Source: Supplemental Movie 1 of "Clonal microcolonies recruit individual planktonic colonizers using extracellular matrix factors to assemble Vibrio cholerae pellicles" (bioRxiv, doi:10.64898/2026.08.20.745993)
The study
The authors culture V. cholerae in thin liquid layers in glass-bottomed wells and use confocal timelapse microscopy at the air-liquid interface to study how a pellicle, a bacterial community on a liquid surface, develops and how its cells come to be there.

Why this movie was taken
It is the basic description of the wild type (C6706 background), with no treatment. Cells constitutively produce ssMBP-AM2.2, a fluorogen-activating protein that fluoresces with added TO1-2p dye; it is shown in white and labels cells, not a gene-expression state. Left: xy maximum projection through z of a field of about 1 mm by 1 mm, stitched from 5 x 5 tiles (60x objective; scale bar 100 µm). Right: enlargement of the white box (5 µm). Bottom: xz side view of the fuchsia box (100 µm). The clock is read as h:min, 00:00 to 06:40, with about 25 min between frames, at 28 °C. Stage drift was corrected during imaging.

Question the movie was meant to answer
How does the population of cells at the air-liquid interface change over time, in number, arrangement and thickness?

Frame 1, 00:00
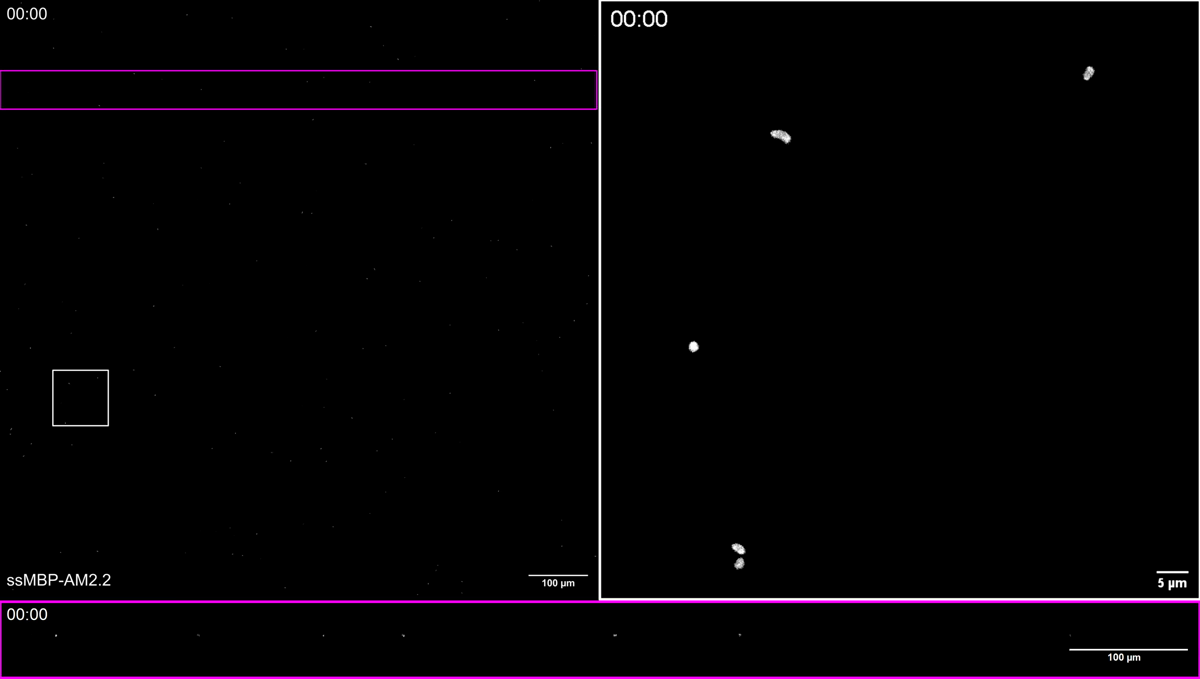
Vibrio cholerae is a curved rod that swims with a single polar flagellum, and it can colonise the surface of a liquid as well as solids. From other work, a pellicle forms when cells at the air-liquid interface, where oxygen is plentiful, become bound together by secreted matrix: the polysaccharide VPS and proteins such as RbmA, RbmC and Bap1. Two processes could fill this interface: cells arriving from the liquid below, and division of cells already there. The movie follows number, arrangement and thickness, which should help separate these. Because ssMBP-AM2.2 is constitutive, its signal reports where cells are; matrix is unlabelled.

At 00:00 the interface is almost empty. Isolated cells are scattered across the millimetre-wide field with no obvious clusters, and the enlarged area holds only about five. One is a curved rod roughly 3 µm long; a compact round one may be a cell seen end-on, its long axis tilted into the liquid. Two lie nearly touching, possibly recent daughters or a chance meeting. In side view the few cells sit at one shared level, as expected for cells held at the surface rather than swimming through the depth. This is a sparse founder population, less than a monolayer, with no visible pellicle yet.

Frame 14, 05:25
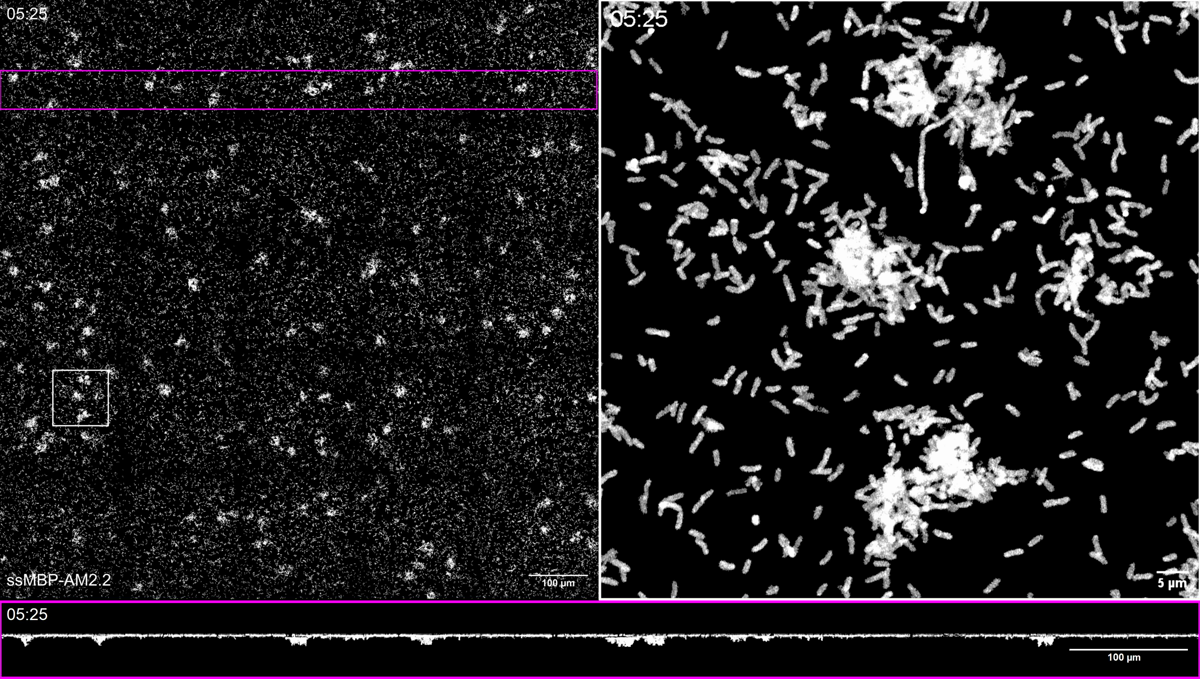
Between 00:00 and 05:25 the *V. cholerae* population builds up in two overlapping ways. First, founders divide in place. The curved rod, the round cell and the touching pair of 00:00, plus a cell that appears by 00:25, become the four microcolonies of the enlarged area. From 00:25 to 02:55 the first three lineages spread 13- to 19-fold in projected area, a doubling about every 35 to 40 minutes. Clonal growth with daughters retained, probably by matrix, therefore builds these clusters, rather than aggregation. Across the field microcolonies level off near a hundred by 02:55, so few are founded later.

Second, single cells settle in the gaps, scattered at first (02:55 to 03:45), then as a sparse field-wide layer of roughly 400 in the enlarged area. They triple from 04:35 to 05:25, outpacing that division rate, and about a quarter of cells or small groups at 05:25 lie over 2 µm from any cell of 05:00. Recruitment from the liquid probably adds to division, though crawling or drift could contribute.

In side view the sheet is thin while clusters bulge up to about 9 µm to one side, presumably into the liquid, so thickening begins locally. Two long cells or chains grow from one microcolony; by 05:25 one has collapsed to a faint thread with a round body, perhaps lysing, while the other, nearly 20 µm long, is intact.

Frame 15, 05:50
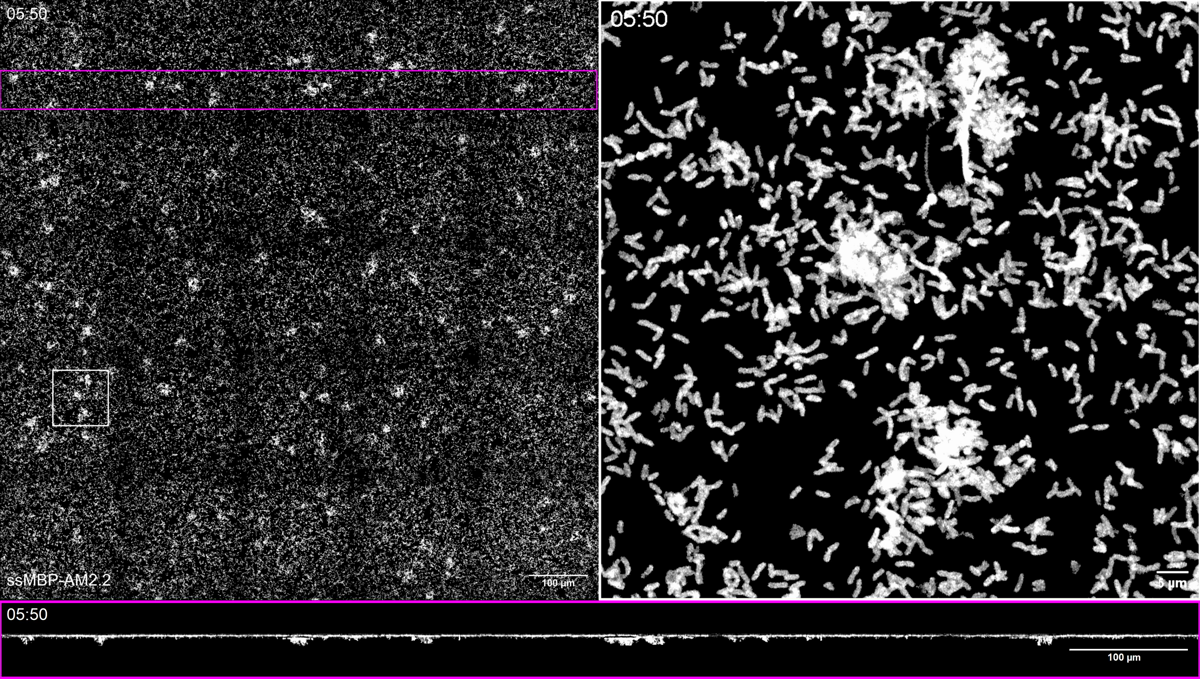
The *V. cholerae* population is now growing mainly by filling the sheet between microcolonies. Cells in the gaps of the enlarged area increase about 1.6-fold in 25 minutes, and the sheet brightens across the wide field. Division at the 35- to 40-minute doubling of the founder lineages would give about the same, so this interval does not by itself require recruitment; arrivals could still be balanced by losses.

The microcolonies hold their positions, consistent with matrix-bound cores, yet they hardly spread, and in side view they reach no deeper. Between them, about half of the cells and small groups still have a cell in the same place, against about a fifth expected by chance. Many have therefore settled, and some probably divide where they sit, while others have left, turned or been displaced; one patch beside the lower cluster has lost cells. The sheet is part fixed and part exchanging. Thickening has not kept pace with spreading over this interval. The remaining intact long cell has collapsed to a faint thread ending in a round body, as its neighbour did, which suggests lysis or wall failure rather than normal division.

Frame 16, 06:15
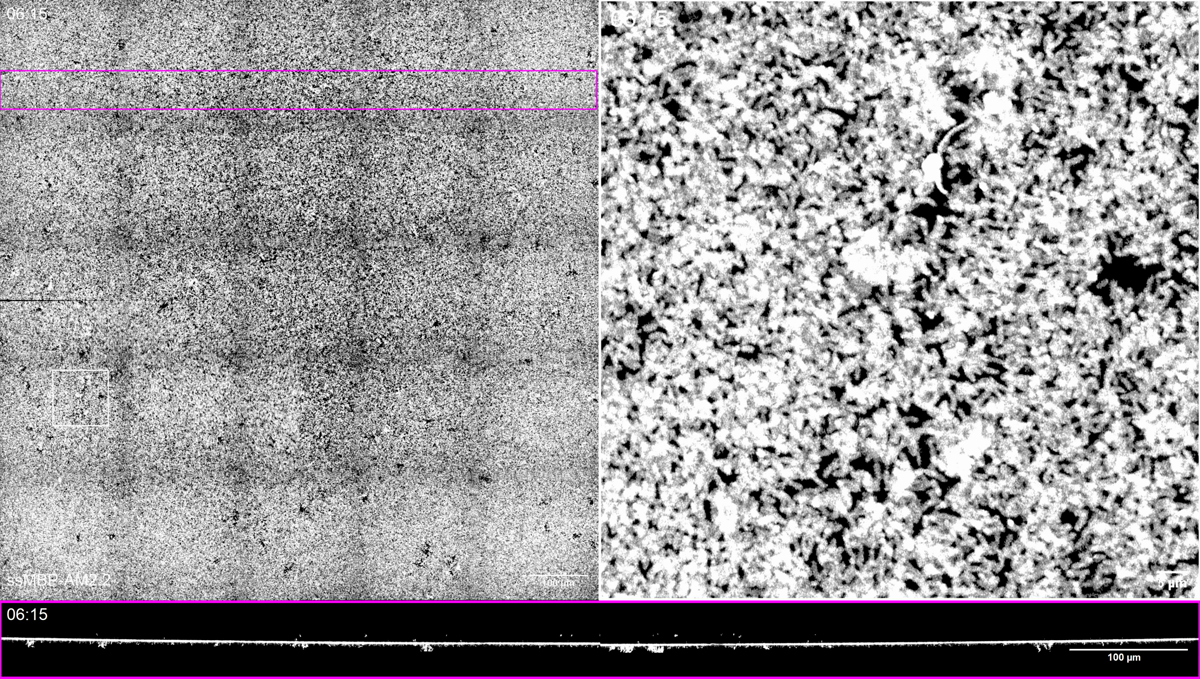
The *V. cholerae* population has abruptly packed the interface into a near-confluent, overlapping sheet, and recruitment from the liquid is now the best explanation. In the enlarged area, cell cover rises from about 30% to 89% in 25 minutes. Even a threefold rise would need a doubling about every 16 minutes, against 35 to 40 minutes for the early founder lineages, and overlap makes the true rise larger.

The microcolonies begin to fade as this happens. They no longer stand out across the field, and about 30% of their sites are now cell-poor compared with the sheet, far more than elsewhere. In the enlarged area three remain as bright patches, but the smallest is no longer recognisable and a hole lies beside its site. In side view some bulges are shallower and others unchanged. Clusters may be losing cells by dispersal or detachment, but they covered too little area, only a few cells deep, to supply the whole sheet.

Filling is almost simultaneous across the millimetre, which argues against growth fronts; lateral flow along the surface remains possible. Cells below may be swimming up an oxygen gradient, since this strain has an oxygen-sensing receptor, Aer2 (PMC9777591), but oxygen and swimming are not shown. The sheet is now continuous yet still thin: number has outpaced thickness.

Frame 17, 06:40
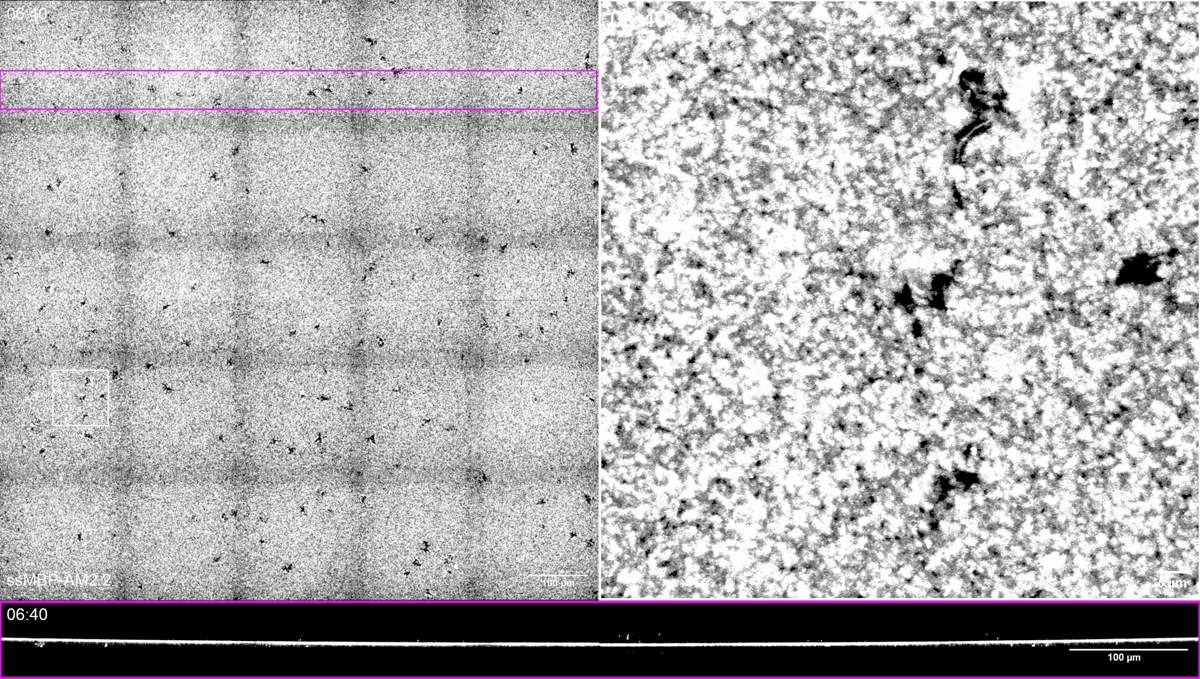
The *V. cholerae* population has closed into a confluent, overlapping sheet across the whole millimetre. Where individual rods and a mesh of gaps were visible, cells now overlap so densely that most outlines are lost, so cell cover can no longer separate arrival from division. In side view the sheet is continuous and only about 2 to 3 µm thick, near the resolution of this view.

Most microcolony bulges have gone: those that hung 5 to 8 µm from the sheet at 06:15 now reach about 4 µm at most. The sheet is too thin to have buried them, so the clusters have dispersed, detached or flattened. About half of their sites across the field are now cell-poor, and about four fifths of the discrete, sharp-edged holes lie within 14 µm of one. The early microcolonies therefore do not seed the thickening here; most leave gaps in the sheet.

One hole has persisted since 06:15 and others have opened at the remaining clusters. A long thread with a round swelling also persists, flanked by cell-free strips. Leftover matrix or local tension might keep cells out of these places, but neither is shown. The sheet and holes shift together by about 3 µm, no more than earlier residual drift, so this says nothing about cohesion.

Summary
*V. cholerae* cells colonised the air-liquid interface as sparse founders, then as clonal microcolonies, then as a layer of single cells between them, and finally as a confluent sheet from which most microcolonies had gone. Founders divided in place, doubling about every 35 to 40 minutes, and microcolonies levelled off near a hundred across the field by 02:55. Single cells began to appear in the gaps between 02:55 and 03:45; by 05:25 there were roughly 400 in the enlarged area, while clusters bulged up to about 9 µm to one side, presumably into the liquid. From 05:25 to 05:50 gap cells rose about 1.6-fold, which division could explain. Between 05:50 and 06:15 cover jumped from 30% to 89%, too fast for division, so cells probably came up from the liquid, perhaps guided by oxygen. Over the same interval microcolonies began to fade, and by 06:40 most bulges were gone and holes lay at or beside many of their sites. In other work, RbmC and Bap1 keep mature pellicles at the interface (PMC9561665); matrix was not labelled here.

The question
The movie answers the question largely. Number rises in two phases: steady growth to 05:50, then an abrupt rise to near confluence (05:50 to 06:15). Arrangement is clear: isolated cells, clonal clusters, clusters among single cells, then a packed sheet with holes (06:40). Thickness does not simply increase: clusters give local depth at 05:25 that has mostly gone by 06:40, while the sheet stays about 2 to 3 µm thick, near the resolution of the side view. Microcolony origin by division is seen by following founders from frame to frame. The origin of the sheet cells is inferred from the rate of filling; arrival was not seen directly with 25 minutes between frames.

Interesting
The pioneers are not the final pellicle. About four fifths of the holes at 06:40 lie within 14 µm of an earlier microcolony, against 7% by chance, and the sheet is too thin to hide buried clusters. Other *V. cholerae* biofilms stop making matrix and disperse at high cell density, when HapR represses matrix genes (PMC12121927, PMC6872173), so quorum sensing may release microcolonies here too; detachment would look similar. I am fairly confident of the loss, not of the cause. Imaging every minute with labelled VPS and RbmA, in wild-type and quorum-sensing mutant cells, would test this.

Microcolonies and sheet may need different machinery. In the study's movie of cells lacking MSHA pili, microcolonies form but cells cover only about 2% of the gaps at 05:48; with an added Bap1 variant, cover is about 13%. That points to attachment, not only division, as a limit on filling the gaps, although label and magnification differ from this movie. Differently labelled cells added below the interface, and aerotaxis and motility mutants, would test what drives the abrupt filling.

Two long cells beside one microcolony persisted from 03:45, then collapsed one after the other (by 05:25 and 05:50) to faint threads with round bodies. Failed division followed by wall failure is my guess; membrane and DNA dyes would show it.

